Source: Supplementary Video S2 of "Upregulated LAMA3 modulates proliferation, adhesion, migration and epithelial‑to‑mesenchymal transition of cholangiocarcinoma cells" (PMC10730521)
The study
The authors study laminins, a family of extracellular matrix proteins, in cholangiocarcinoma (bile duct cancer). In cultured human cholangiocarcinoma cell lines they use transient siRNA to knock down LAMA3, which encodes the laminin α3 chain, and test the cells in several behaviour assays.

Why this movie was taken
It belongs to the time-lapse cell tracking experiment, here in the line KKU-213 (labelled KKU-M213 in the frames), derived from a Thai patient. Top row: siNeg, non-targeting control siRNA. Bottom row: siLAMA3. The columns are labelled Sample A and Sample B; the paper does not say how they differ. Cells in a 96-well plate were transfected, and 48 h later stained with Hoechst, a DNA dye, shown in grey, so nuclei are seen and cell outlines are not. Imaging was on an Operetta high-content system with a 40× objective, every 15 min for 12 h. The file has more frames than that interval would give; why is not stated. No clock or scale bar is visible in the frames supplied.

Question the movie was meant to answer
How do the cells move over time in siLAMA3 compared with control wells, and does their movement differ?

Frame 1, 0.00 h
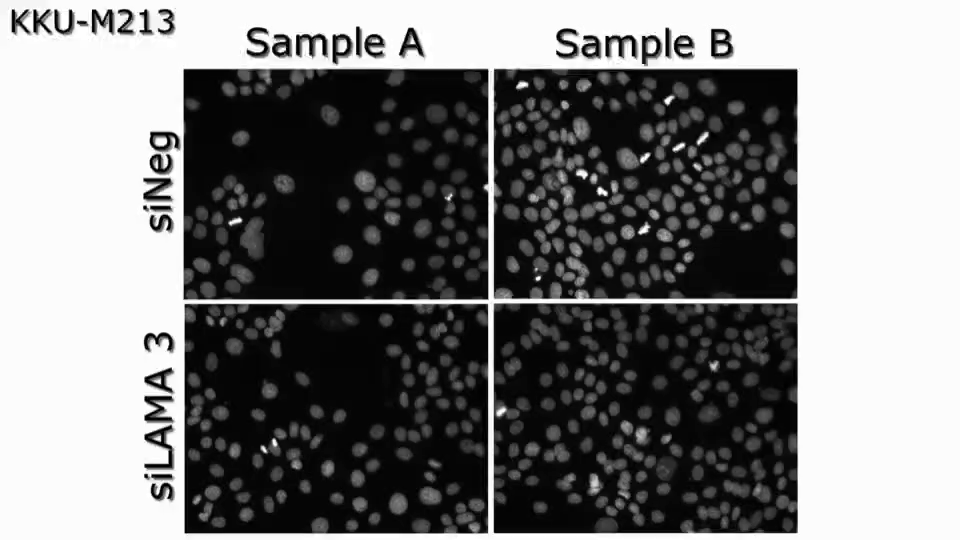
These are bile duct cancer cells growing as an incomplete epithelial sheet, and the experiment probes how they travel when they can make less of one matrix component. In other epithelia, laminin α3 joins β3 and γ2 chains to form laminin-332, which cells secrete beneath themselves and grip through integrins α3β1 and α6β4. That grip can either support crawling or anchor cells in place, so losing α3 could change movement in either direction. The siRNA targets LAMA3 mRNA, and laminin deposited earlier may persist; the frame does not show how much protein remains at 48 h. Hoechst marks only DNA, so each nucleus stands in for its cell's position, while protrusions and cell contacts go unseen.

At the start, all four populations contain mostly smooth, oval interphase nuclei, with cell-free spaces available for spreading, widest in Sample A. Cells are cycling in both conditions: control Sample B holds several compact, bright metaphase-like plates, and siLAMA3 Sample A has a paired figure that is probably a separating anaphase. A few oversized or lobed nuclei suggest polyploidy, and small bright fragments in control Sample B may be dying cells. Local crowding already differs between fields, which could itself affect movement; a single frame cannot yet show migration.

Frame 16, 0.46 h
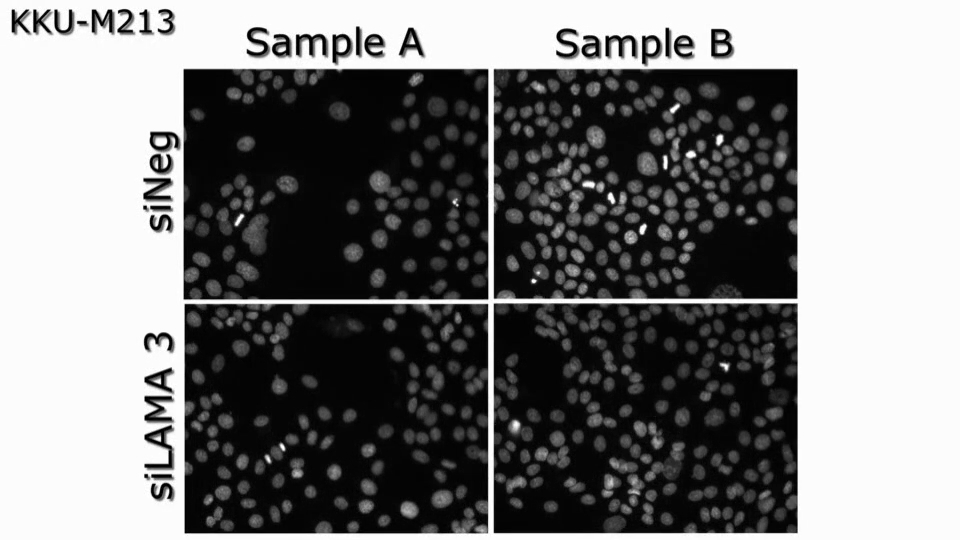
Several cells are completing chromosome alignment, and one may be separating its chromosome sets, so the clearest activity this half hour is division, not migration. In control Sample B, two ragged chromosome masses have tightened into straight bars, as expected when microtubules bring chromosomes to the spindle equator. The plate beside the largest nucleus has swung toward vertical, probably because cortical dynein pulls on astral microtubules and turns the whole spindle.

In siLAMA3 Sample A, the paired figure's halves have moved further apart while staying parallel, as in anaphase; an intact interphase nucleus lies between them, which is unusual and leaves two separately condensed nuclei possible. In siLAMA3 Sample B, one chromosome mass remains irregular, perhaps from slow alignment or a multipolar spindle. These few cells cannot show an siRNA effect.

Nuclei in all four wells moved about half a nuclear width in a similar direction; such agreement between wells is probably a field shift, so it should not be counted as migration. In siLAMA3 Sample B, cells along one side have begun to part, opening a new nucleus-free patch in what was an almost even layer. No difference in movement is yet clear.

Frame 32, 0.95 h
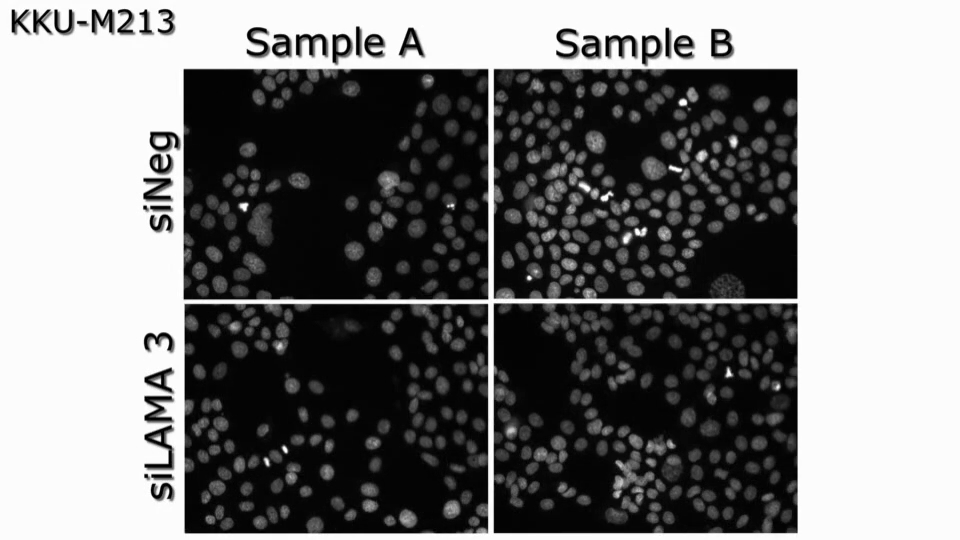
The siLAMA3 Sample B sheet is starting to retract: cells drew back from the new patch and a second opening began in the interior, so the area more than a nuclear width from any nucleus doubled to about 8% of the field. Tension through cell contacts outpulling local grip would do this, but grip is not reported here.

Individual migration is now separable from a shared field shift, because neighbouring cells travel different ways. In control Sample A, the upper cluster moved sideways by nearly two nuclear widths while nuclei across the gap moved less than one; one isolated nucleus approached that cluster. In siLAMA3 Sample A, nuclei near the gap also moved while the paired figure stayed almost still. Both conditions contain motile cells; typical steps are somewhat longer in the control fields, on too few fields to interpret.

Mitoses continue with mixed outcomes. In control Sample B, one plate split into two chromosome sets, while its speckled neighbour condensed. Two other plates there lost their form and became single ragged nuclei without visible daughters, suggesting exit without division. The plate beside the largest nucleus turned by roughly another quarter turn and stays in metaphase. The irregular mass in siLAMA3 Sample B is now three-armed, favouring a multipolar spindle; control Sample A's plate also became triangular, so abnormal mitosis cannot be attributed to knockdown.

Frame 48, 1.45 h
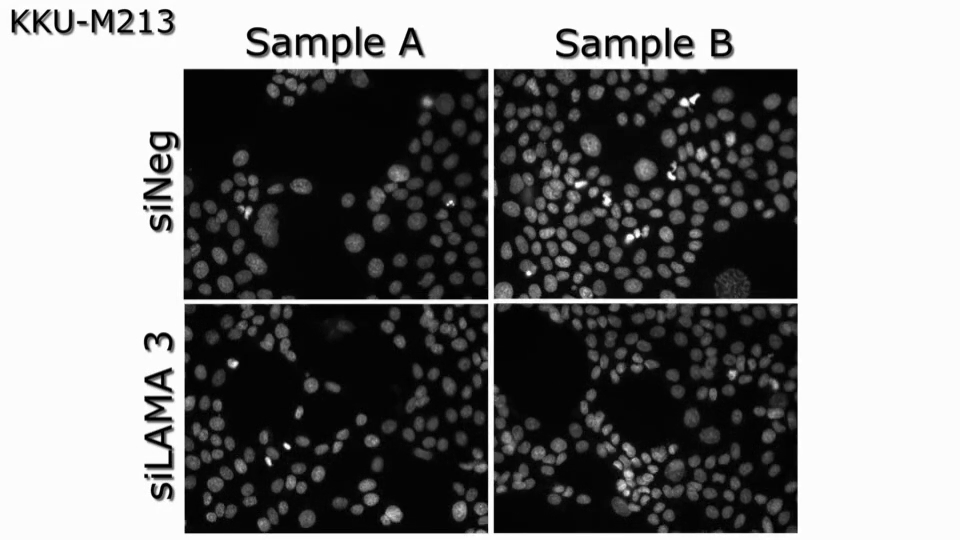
Mitosis continues in both conditions, but its outcomes are diverging from cell to cell. In control Sample B, the plate beside the largest nucleus stayed compact, then broke into an uneven, lobed figure, so it has probably entered anaphase with poor segregation, although a tilted spindle could look similar. Control Sample A's triangular figure pulled into two unequal lobes that still touch and are dimming, a better case for failed segregation. The three-armed figure in siLAMA3 Sample B lost its arms, rounded and dimmed, suggesting mitotic exit. The siLAMA3 Sample A pair has not visibly decondensed, so if it is a division, nuclear reformation is slow.

Cells keep migrating. In siLAMA3 Sample A, two nuclei inside the gap travelled about a nuclear width or more while the paired figure hardly moved; control Sample A's upper cluster also advanced. In siLAMA3 Sample B, retraction widened both gaps, nearly doubling the cell-poor area to about 15% and leaving the nuclei between them as a narrow file, probably cells holding contacts while their neighbours withdraw. Positions update in roughly quarter-hour steps, so jumps are not bursts of speed. Typical steps overlap between conditions in this half hour, so no siRNA difference in movement is clear.

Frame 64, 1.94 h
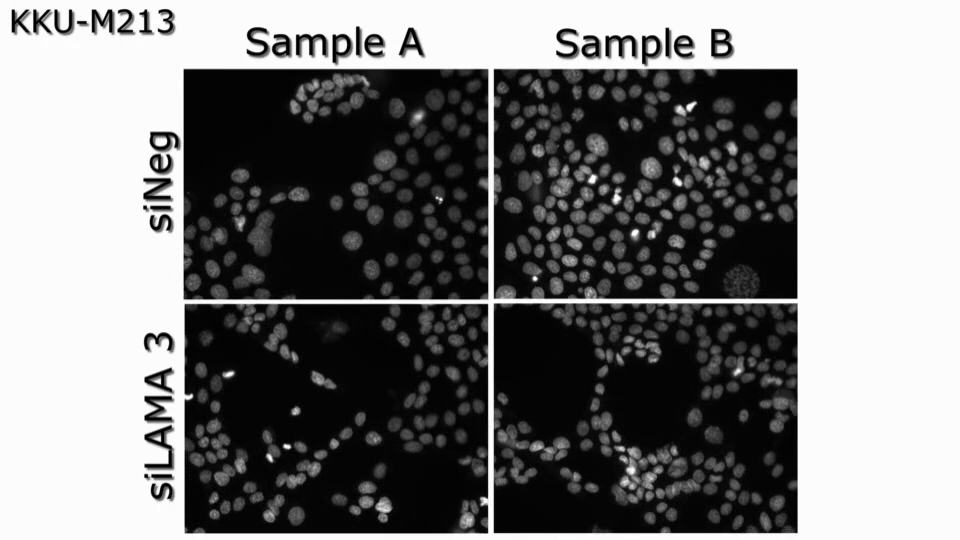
Cells are travelling as connected groups in both conditions. In control Sample A, the upper cluster moved toward the gap by roughly a nuclear width or more, so its packed far edge is now in view; its nuclei largely kept their neighbours, probably because cadherin junctions couple them. The sheet opposite advanced more slowly. In siLAMA3 Sample B, the file between the gaps thinned to nearly single nuclei while cells bunched at both ends, leaving the inner gap rounder. This suggests tension along a cohesive strand, perhaps from actomyosin, with weaker substrate grip only a guess. In siLAMA3 Sample A, the two nuclei in the gap came together, and a nearby bright nucleus now resembles a metaphase plate.

The siLAMA3 Sample A division pair remains condensed, unusually late for simple telophase. Control Sample B's lobed figure is compact again, so my anaphase reading is doubtful. Fields differ too much in crowding to assign a knockdown effect.

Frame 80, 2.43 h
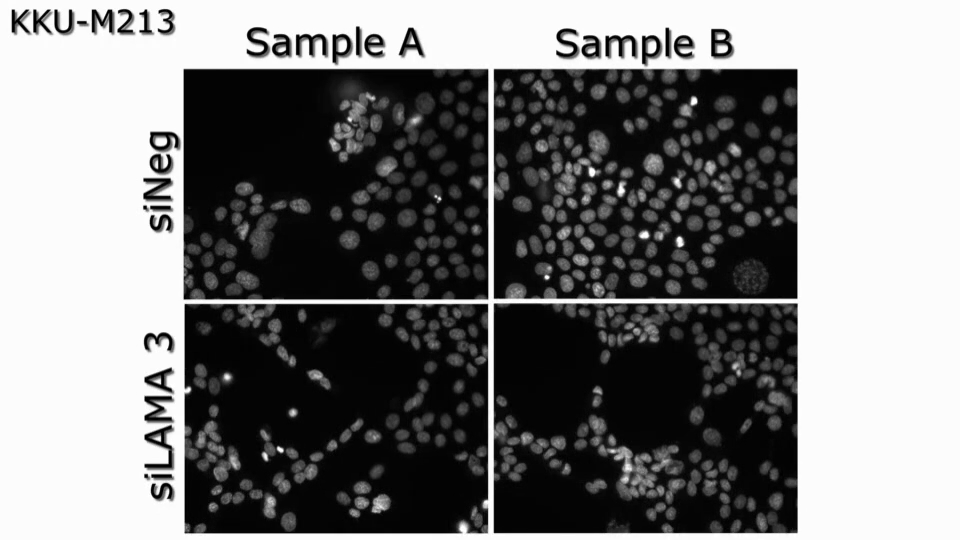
Contraction of connected cell groups now explains the largest movements better than steady crawling does. In control Sample A, the upper cluster swung toward the neighbouring sheet in two steps and collapsed from a broad band into a tight clump. Its nuclei became crowded and overlapping, and open space widened behind it. Junction-linked actomyosin probably pulled the cells together as part of their attachment to the substrate failed; the blurred signal above the clump may be cells lifting out of focus. My earlier reading of this cluster as advancing into the gap is therefore doubtful, since retraction fits better.

In siLAMA3 Sample B, the file between the gaps lost nuclei along its middle while the upper group withdrew and the lower group stayed packed. The strand is stretched or broken, which unseen cytoplasm leaves unresolved. Because the control retracts too, this is not evidence of weaker grip from LAMA3 loss.

The condensed pair in siLAMA3 Sample A persists, and one nearby plate-like nucleus is now a compact spot, either a tilted mitotic plate or a dying nucleus.

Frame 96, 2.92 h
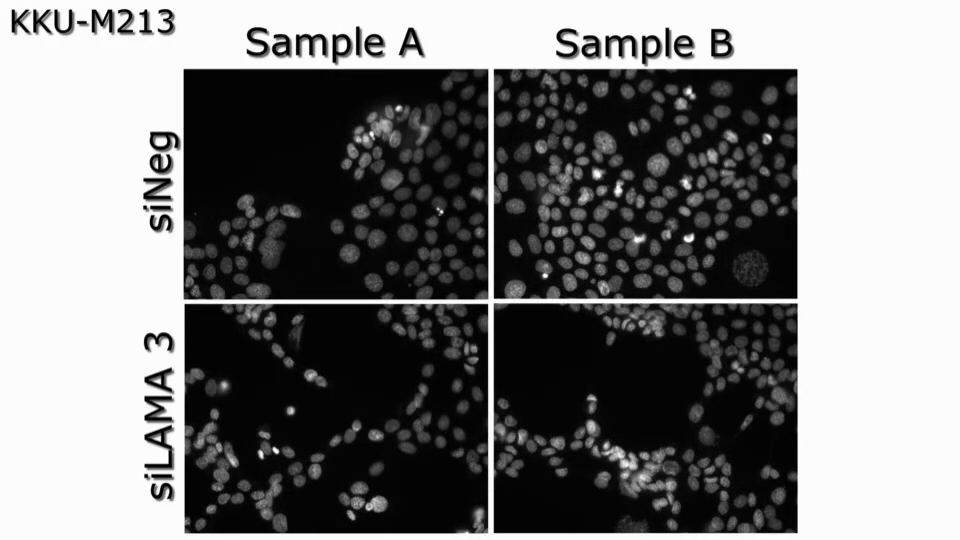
Cell groups are still being pulled together, and in control Sample A the collapsed clump is now drawing into the neighbouring sheet. Its nuclei shifted toward the sheet and opened from a tight ball into a curved band along its margin, while the haze above them faded, so cells that had lifted may have settled or left the focal plane. Between clump and sheet, a nucleus stretched into a long streak and then bent. Forces from contractile neighbours probably reach it through junctions and the cytoskeleton, although squeezing or tilting could look similar.

In siLAMA3 Sample B, the file's remaining upper nucleus withdrew toward the upper group while the lower stump stayed with its group, widening the nucleus-free stretch. That favours rupture and recoil, though a thin cytoplasmic bridge would be invisible. Retraction therefore continues in both conditions.

The condensed pair in siLAMA3 Sample A still has not decondensed, making stalled mitosis or death increasingly plausible. At that field's edge, four nuclei that had been separate ovals drew together and flattened against one another. They kept interphase texture, so this is crowding under tension, not a new division.

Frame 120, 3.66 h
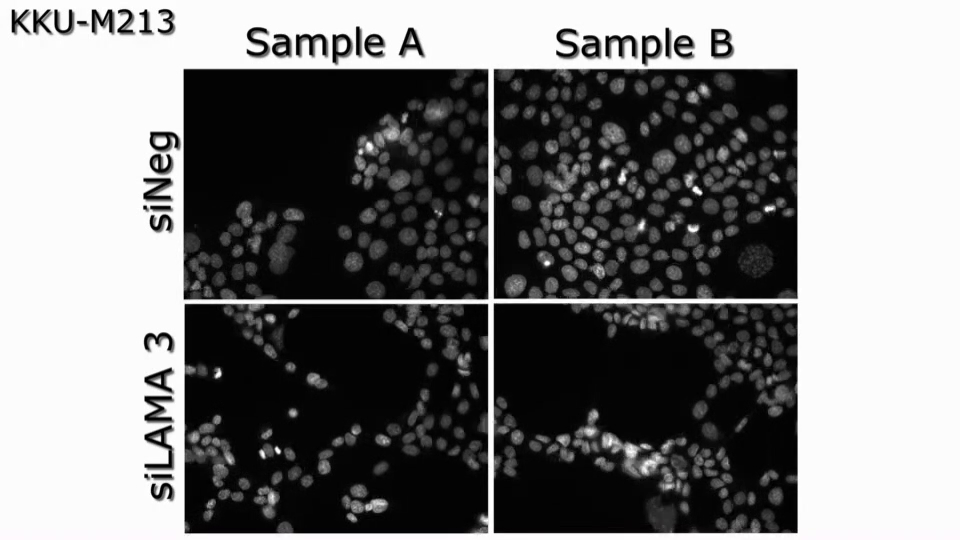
Cells in siLAMA3 Sample B keep drawing into compact groups after the file broke. The lower stump shortened toward its group, and that group thickened into a bright, overlapping mass. Bright overlap probably means cells piling up or standing taller, rather than more DNA per cell. Actomyosin tension without an opposing strand would produce this, although weakened attachment could contribute. The control behaves similarly: in Sample A, the clump tightened against the sheet margin, and the streaked nucleus is gone, leaving rounder nuclei nearby, consistent with released strain or a change in tilt. Retraction therefore still does not separate the conditions.

In siLAMA3 Sample A, the file leading into the gap spaced out, leaving one nucleus isolated between it and the gap pair, and the stretched nucleus beside it shortened. The condensed pair still persists, further supporting arrest or death.

Control Sample B gained two bright, plate-like figures, so cells continue entering mitosis. One older figure alternated between spot and crescent, probably a turning spindle, while its curved neighbour stayed condensed.

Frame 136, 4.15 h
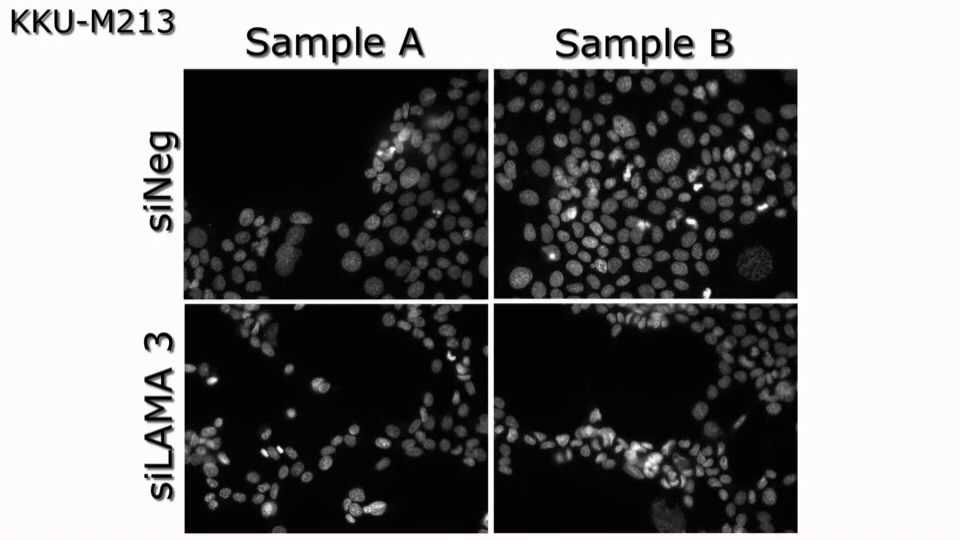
Contraction is slowing into consolidation, with control Sample A's clump still visibly drawing in. It moved by about a nuclear width, and its nuclei now overlap in a slanting band along the sheet margin, while isolated nuclei beyond the sheet hardly moved. Junction-linked tension within the margin probably explains this better than whole-sheet crawling. Haze has spread behind the band, consistent with cells stacked out of focus.

In siLAMA3 Sample B, the lower group stays piled up and its stump barely shortened, so most recoil after the file's separation may be spent. Near the smaller gap, a thin nucleus lengthened, probably under tension from neighbours or squeezed along a narrow strand.

In siLAMA3 Sample A, the two nuclei in the gap rounded together but hardly travelled. The condensed pair persists. In the far sheet, a larger kidney-shaped nucleus was replaced within one step by a small bright crescent, which favours chromatin collapse in a dying cell over a mitotic plate. Control Sample B also gained a brightly condensed nucleus, which then dimmed somewhat without showing a clear division. Nuclei typically stepped about 0.3 of a nuclear width per quarter hour in the control fields and just under 0.2 in the siLAMA3 fields, a difference that density could still explain.

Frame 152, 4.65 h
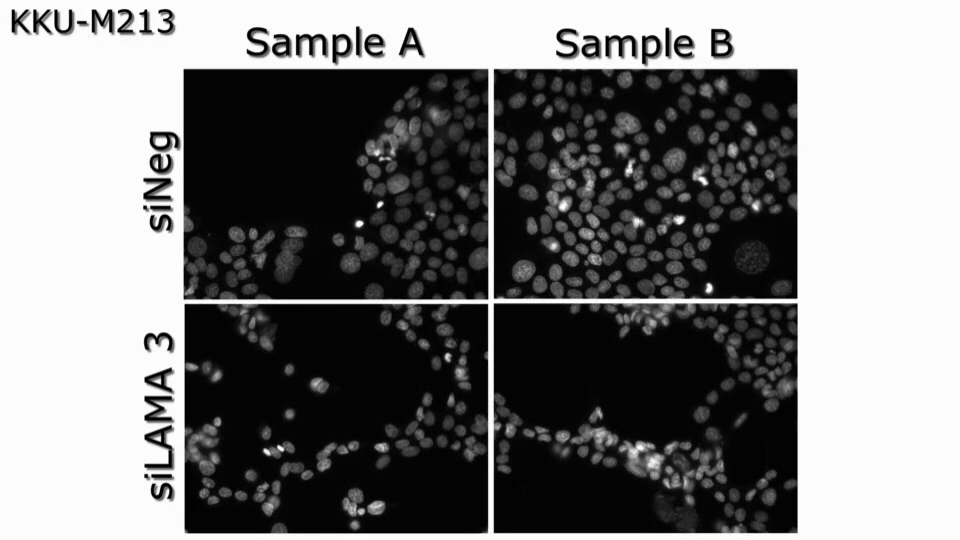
Cell death is now the likeliest new event, and it appears in the control. At the Sample A sheet margin, just below the clump, one compact bright body appeared alongside a triangular nucleus with a bright rim, which then shrank to a dense spot. Chromatin condensing against the nuclear envelope and then collapsing fits apoptosis, although death debris settling into focus could explain the first body. Losing attachment during the earlier retraction may have triggered it, but that is a guess.

The clump itself loosened: overlapping nuclei became distinguishable and the adjoining margin edged outward into the gap, so its contraction has eased or partly reversed. Bright arcs within it may be squeezed nuclei or condensed dying chromatin.

In siLAMA3 Sample A, nuclei between the two sheets drew into a straighter file, probably a strand under tension, while the condensed pair persists. The siLAMA3 Sample B group stays in place, though its brightest pile spread slightly. Several control Sample B plates turned irregular without clear division. Control nuclei again took longer steps, roughly 0.3 of a nuclear width per quarter hour against 0.2, though sheet and strand geometry differ.

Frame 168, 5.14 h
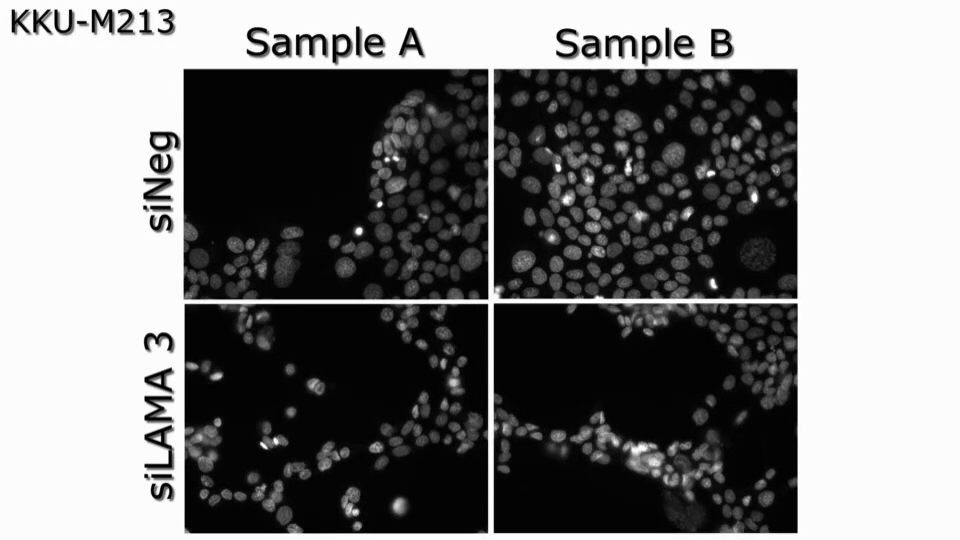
Chromatin breakdown in control Sample A now strengthens the case for cell death. The bright arcs within the former clump have collapsed into a short row of dense dots, which fits nuclear fragmentation better than squeezing, and the two compact bodies at the margin have not decondensed. Neighbouring nuclei have meanwhile settled into a smooth, convex edge with less overlap, so living cells are probably respreading under line tension along the border.

In siLAMA3 Sample A, a bright oval nucleus in the lower gap became a round, blurred body and moved further from its former companions. That cell has probably rounded up and lost grip, entering mitosis or dying; defocus hides which. The far-sheet crescent became a small, smooth oval and formed no daughters, favouring dying chromatin over a turning plate.

Control Sample B still has condensed figures, including a ragged mass that tightened into a short bar. The siLAMA3 Sample B pile barely moved. Both conditions show suspected death, so it does not separate them. Movement may: nuclei stepped about 0.3 of a nuclear width per quarter hour in the control and just under 0.2 after siLAMA3, in two fields each.

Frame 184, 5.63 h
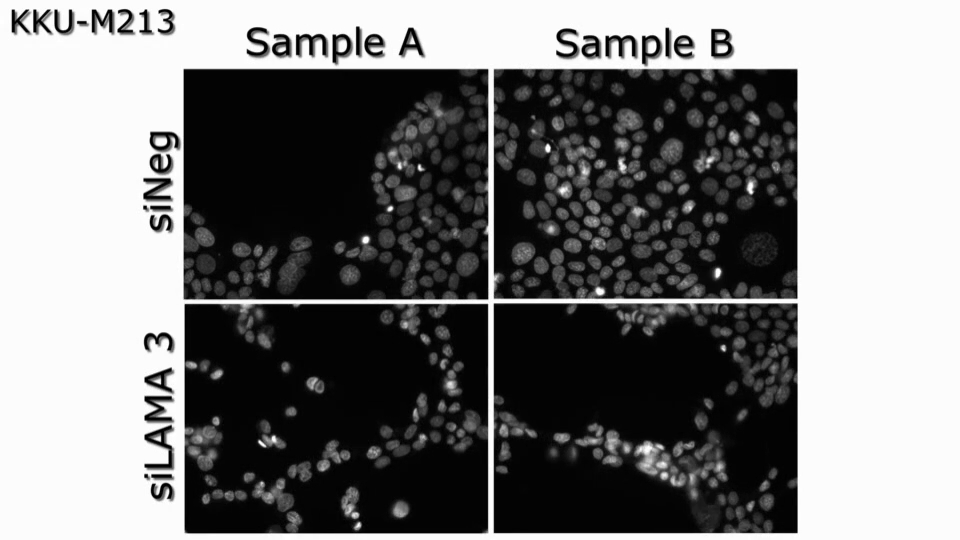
Dying cells are now breaking up their chromatin in the control. In Sample A, the row of dense dots at the former clump split into several pieces that then spread apart, while neighbouring nuclei stayed intact in a smooth margin. That fits apoptotic fragmentation, probably with living neighbours closing ranks around it. In control Sample B, a bright body beside a dim nucleus first stretched into a streak with fine threads, then rounded into a dense dot. This could be a dying nucleus, or chromatin caught in a bridge after failed division. Several nearby plates became ragged without forming clear daughter pairs, so stalled mitosis remains plausible.

In siLAMA3 Sample B, nuclei projecting into the larger gap drew down into the strand, straightening its edge, as expected under line tension; a small condensed body also appeared at the opposite sheet's margin. In siLAMA3 Sample A, the rounded body dimmed and regained nuclear texture, weakening my suggestion of mitosis or death. The condensed pair persists. Nuclear steps remain shorter in both siLAMA3 fields than in either control field, but collective sheet motion accounts for part of the control's advantage.

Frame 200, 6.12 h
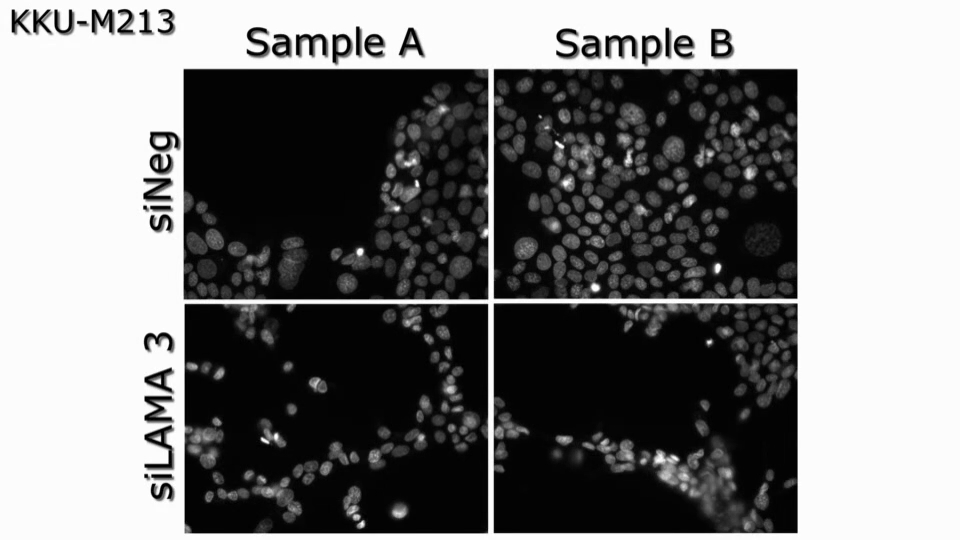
The cell group beside the broken strand in siLAMA3 Sample B has started moving as a body again. In one late, abrupt step, one side of its bright pile shifted a nuclear width or more away from the gap, toward the giant dim nucleus it had been joined to by a stretched file. That giant nucleus slid too and blurred beyond recognition. The trailing nuclei strung out into a slanting line, while those farther along the strand hardly moved. Nuclei at the group's core blurred together, so cells there are probably heaping up or peeling off the substrate as actomyosin outpulls local adhesion. I had thought most of this recoil was spent; it was only paused. The control showed comparable retraction earlier, so weaker grip after LAMA3 loss remains a guess.

In control Sample B, the suspected dying body passed from a dot through a V to a short bar, with specks still trailing. This now favours a turning metaphase plate with unaligned chromosomes, though dying chromatin remains possible. The dense fragments in control Sample A persist. In siLAMA3 Sample A, the persistent pair's two bars remain apart and condensed, and the nucleus that lay between them has been squeezed into a narrow shape.

